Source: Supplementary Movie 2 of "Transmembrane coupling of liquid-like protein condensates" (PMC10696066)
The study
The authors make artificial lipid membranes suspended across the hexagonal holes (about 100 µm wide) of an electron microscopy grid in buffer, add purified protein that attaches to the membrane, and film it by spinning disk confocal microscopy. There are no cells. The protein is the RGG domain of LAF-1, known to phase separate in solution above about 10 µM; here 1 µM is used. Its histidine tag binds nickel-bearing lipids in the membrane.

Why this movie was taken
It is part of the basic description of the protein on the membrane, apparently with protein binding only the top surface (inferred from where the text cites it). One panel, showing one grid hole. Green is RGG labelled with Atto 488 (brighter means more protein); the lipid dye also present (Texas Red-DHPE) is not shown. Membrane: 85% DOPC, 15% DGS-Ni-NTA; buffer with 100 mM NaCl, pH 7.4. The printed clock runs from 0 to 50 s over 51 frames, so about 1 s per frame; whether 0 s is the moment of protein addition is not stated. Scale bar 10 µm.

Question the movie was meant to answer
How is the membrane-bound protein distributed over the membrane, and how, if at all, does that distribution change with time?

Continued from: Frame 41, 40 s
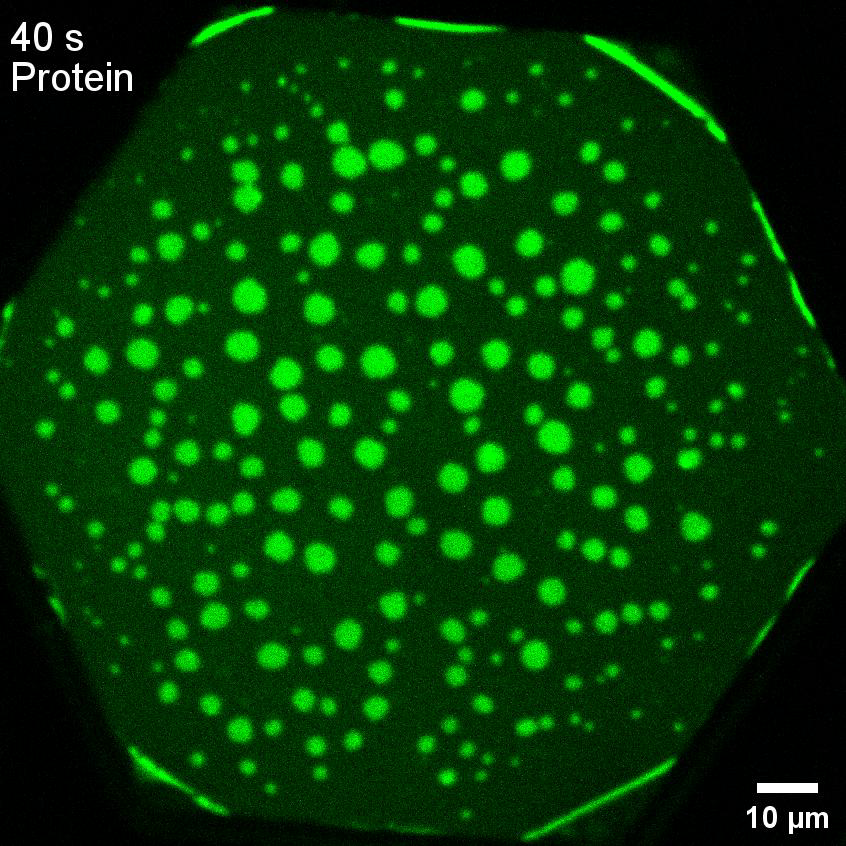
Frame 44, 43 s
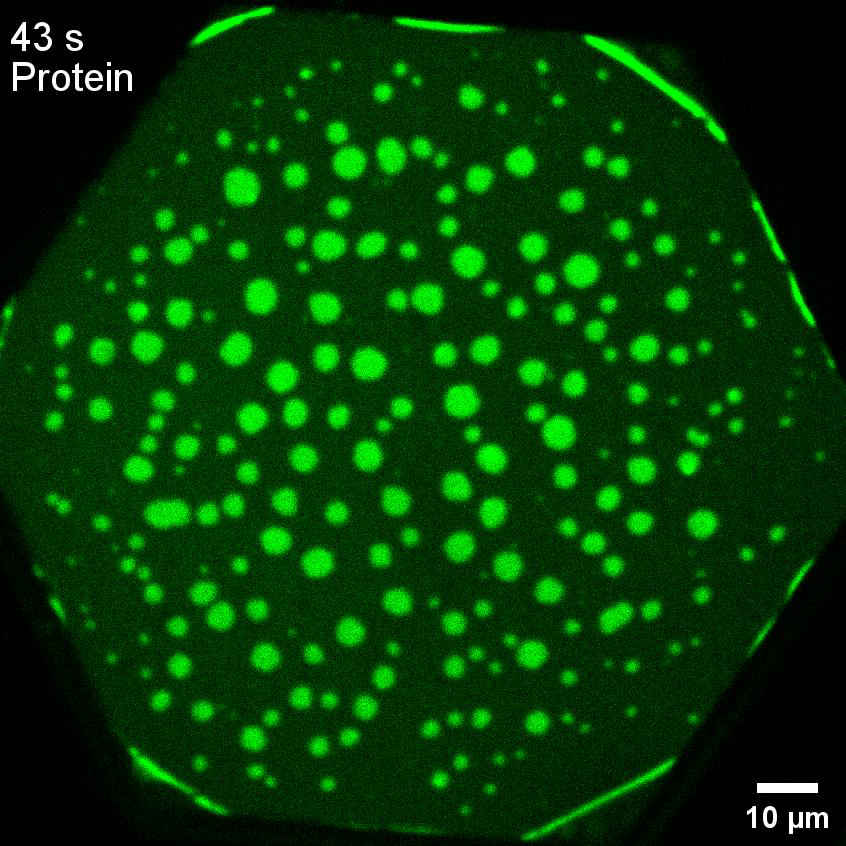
The RGG-rich domains keep coarsening by fusion, and the abutting pair in the upper-left chain has finally joined. It formed a rod by 41 s and an oval at 42 s, and was nearly round at 43 s. Two domains about 4–4.5 µm across became one about 6 µm across, roughly what area conservation predicts, so fusion alone explains this growth without added protein. The pair joined within about 1 s of coming into contact at 40 s and needed only about 2 s more to relax, so diffusing into contact, rather than bridging or flow inside the condensate, set the pace here.

In a row of close neighbours at the left, a small domain fused with one member by 41 s and their product met the next at 42 s, leaving a rod about 7–8 µm long at 43 s. The next two members remain separate, again showing pair-by-pair fusion. A new rod has formed toward the lower right, while two large domains near the top that almost touched at 40 s have drifted slightly apart.

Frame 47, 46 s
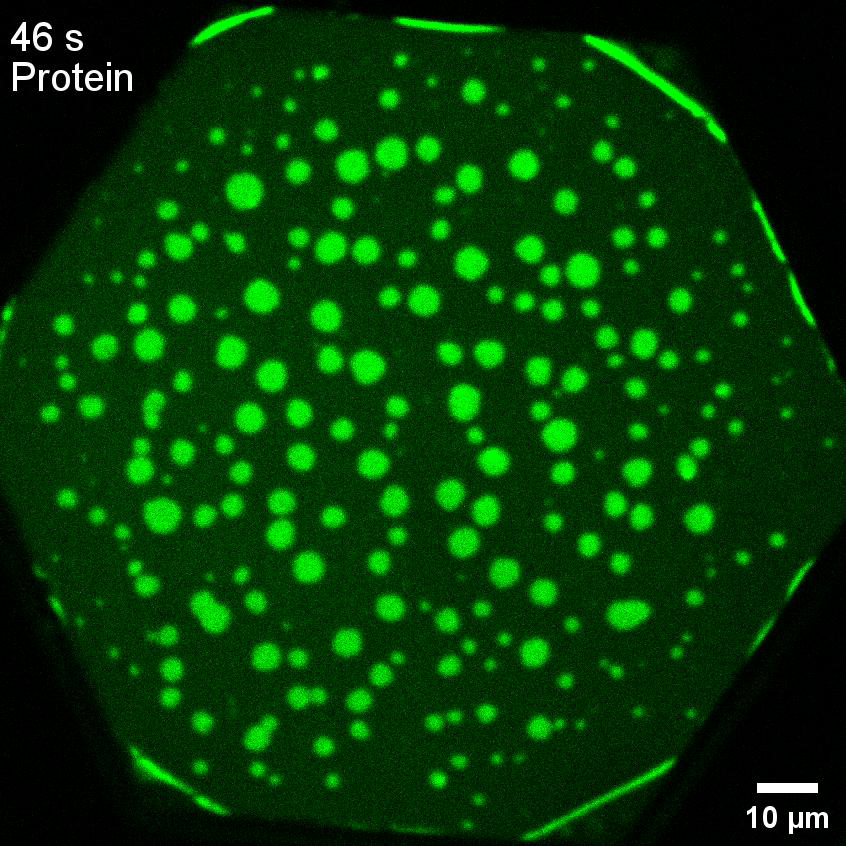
The RGG-rich domains keep coarsening by fusion, and some now meet a new partner before finishing relaxation. The rod toward the lower right shortened to an oval at 44 s and was compact by 45 s, just as it reached a small neighbour; by 46 s it had taken that in and was oval again, about 7 µm long. The left-hand rod was nearly round by 45 s, about 6 µm across, roughly as area conservation predicts, while the next two members of its row are still separate.

A close pair at the lower left has joined into a peanut at 46 s. Another pair, left of centre, has drifted closer, but a strip of dilute membrane roughly 1 µm wide still separates its members, so they have not yet made contact.

One large domain near the centre went from round to slightly oval with no visible fusion and no change in area. This is probably a boundary fluctuation or local membrane flow, meaning line tension may be modest, but the change is small.

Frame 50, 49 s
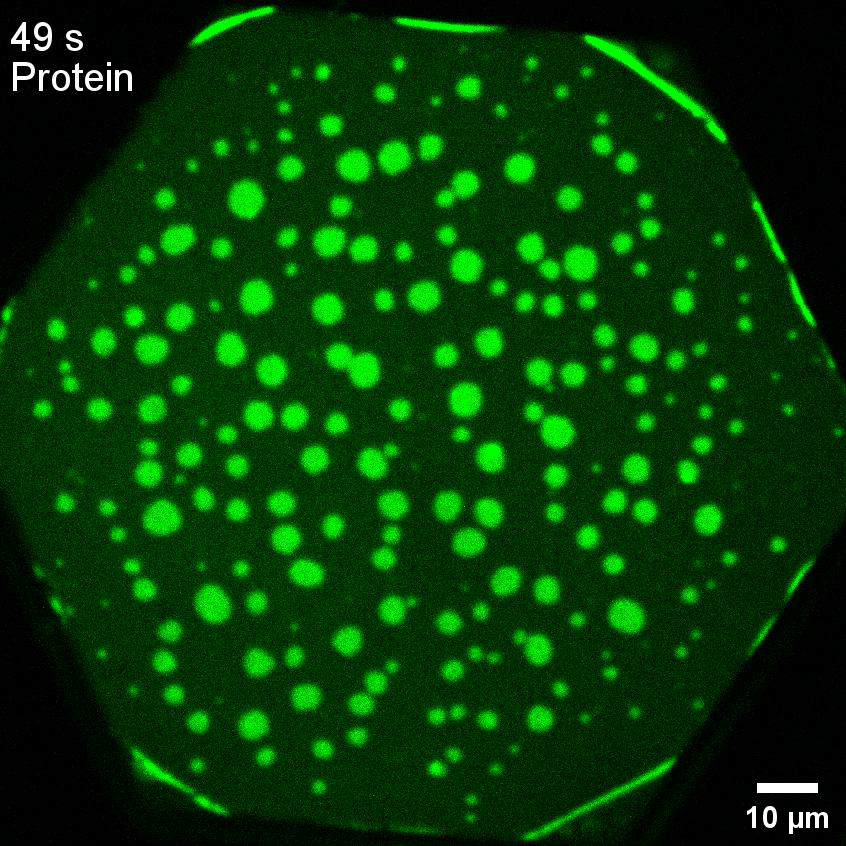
The RGG-rich domains are still coarsening by fusion, and the close pair left of centre has joined. A narrow dilute gap remained at 47 s, only a dim line at 48 s, and at 49 s a broad-necked peanut had formed. Bridging thus followed within about 1–2 s of contact, similar to the time domains take to relax, so the long wait was mostly the approach. At the lower left, the peanut shortened to an oval by 47 s and is now almost round, while smaller mergers nearby became compact. Farther up on the left, a domain touched a small neighbour at 48 s and the two were a single oval by 49 s.

The oval domain near the centre has become nearly round again without a visible merger, and another below and left of it has turned oval. This strengthens the idea of boundary fluctuations, probably thermal or flow-driven, against modest line tension. Many domains remain separate, the largest about 6 µm across, so the condensate is still far from a single coarsened phase.

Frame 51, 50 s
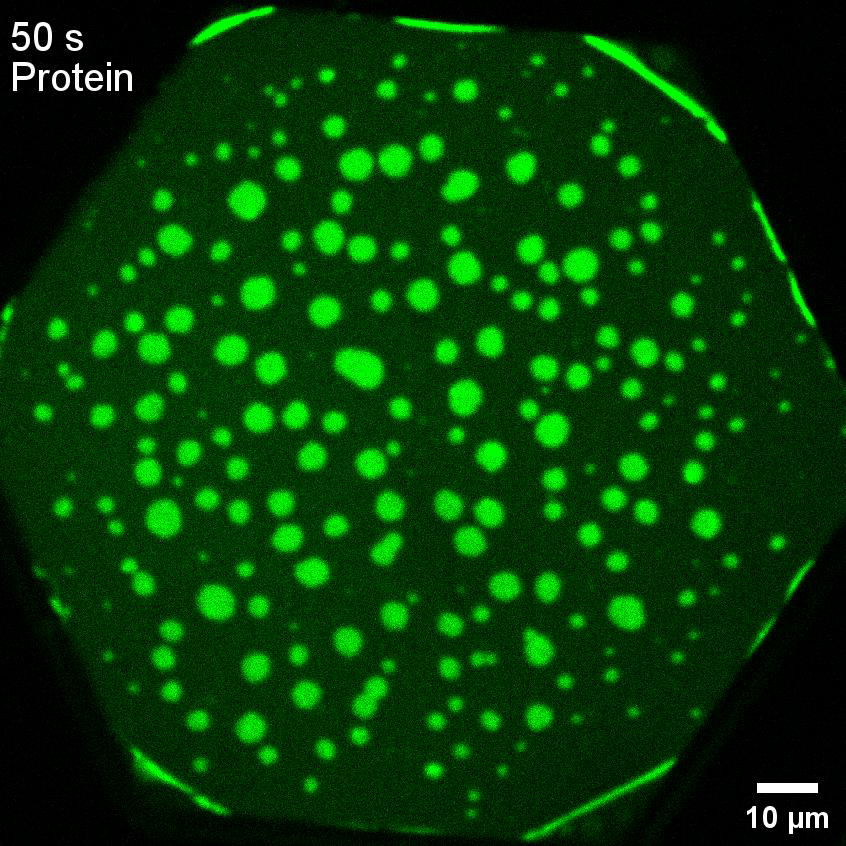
The RGG-rich domains are still fusing as the movie ends, so coarsening is unfinished. Left of centre, the broad-necked peanut has filled in its neck within 1 s and is now a smooth bean about 8–9 µm long, as expected when line tension removes the most sharply curved boundary first. Near the top, a mid-sized domain and its small neighbour have become one oval. Below centre, two small domains have fused into a short rod, and a pair lower down has joined at a neck. Meanwhile, three larger close neighbours just below centre remain separate.

Over 50 s, the bound protein has gone from more than 400 domains, mostly 1–3 µm across, to about 170 larger ones, up to about 6 µm when round, within a persistent but dimmer dilute layer. The repeated mergers and rounding support a two-dimensional liquid that coarsens by encounter and coalescence. Ripening looks minor after the first seconds, because small domains that escaped fusion did not shrink over 8–15 s; it could still remove domains too small to resolve. Whether any barrier delays fusion after contact remains a guess.

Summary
RGG is held to nickel lipids in a fluid bilayer by its histidine tag, so it can move in the membrane plane, while weak contacts between chains pull it into dense patches. In solution it condenses only above about 10 µM, so at 1 µM, concentration on the membrane probably drives separation. By 0 s it had already separated into more than 400 RGG-rich domains, mostly 1–3 µm across, within a dimmer layer that probably holds dilute bound protein. Domains then drifted, met and fused. Merged pairs usually rounded within about 1–4 s, as line tension shortened their boundaries (for example 4–7, 21–24 and 41–43 s), with no clear dependence on size. Rounded domains reached about 5 µm by 14–19 s and 6 µm by 43–50 s, while their number fell to about 170. Domains of equal size brightened, mostly in the first 15–20 s, while the dilute layer dimmed by about a fifth overall, so protein was still entering the dense phase; later growth mainly regrouped it. At 50 s fusion was continuing, including a bean-shaped merger 8–9 µm long. Border accumulations barely changed.

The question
The movie answers this clearly for distribution and its change, but only partly for mechanism. Bound protein is uneven: many separate, mostly round, dense domains lie in a continuous, dimmer layer, as every frame shows. Over 50 s the domains become fewer, larger and more widely spaced (compare 0, 19, 34 and 50 s). Fusion and rounding at 19–24, 31–34 and 40–43 s show that they behave as a two-dimensional liquid and coarsen largely by coalescence. Neighbours move almost independently, which suits diffusion. After about 12 s, small domains that did not fuse did not shrink, so ripening is probably minor, though dissolving domains below resolution could be missed. The movie does not show how domains first formed or where coarsening ends; in a companion movie with more nickel lipid, membranes look uniform at 1 min after protein addition, domains appear at about 2–3 min and many remain separate at 15 min. Without the lipid channel or a side view, it cannot show lipid reorganisation, membrane bending or which surface holds protein.

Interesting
1. Close approach often does not lead to fusion. Many neighbours come within about 1 µm and separate again (36–40 s), and even pairs with no visible gap often part; once a bridge forms, they almost always merge. Where a wait could be timed, most of it was drift, with apparent contact lasting only about 1–2 s (29–31, 40–41 and 48–49 s). A thin strip of dilute membrane or weak repulsion, perhaps from membrane curvature, might resist bridging, but unresolved gaps could explain it too. Faster, higher-resolution imaging at varied salt and membrane tension would test this.

2. One domain dimmed abruptly at 23–24 s, but it also widened and kept more than nine-tenths of its signal; its total had recovered by 28–31 s, and after fusing it matched its neighbours by 37 s. A bulged patch may have flattened, or the patch may have left focus briefly; loss of a protein layer is less likely. The dimming is clear, the explanation tentative. Z-stacks and side views with the lipid dye could show bending.

3. Domains near the rim are sparser only at first. By 20 s they are about as numerous per area as in the centre, but they stay smaller, about 2 µm against 4 µm at 50 s, and the dilute layer there is slightly dimmer. Less bound protein, drag near the support or uptake by the border might limit growth; defocus could also contribute. My confidence is low. Z-stacks with the lipid channel and bleaching of border strips would help separate these.

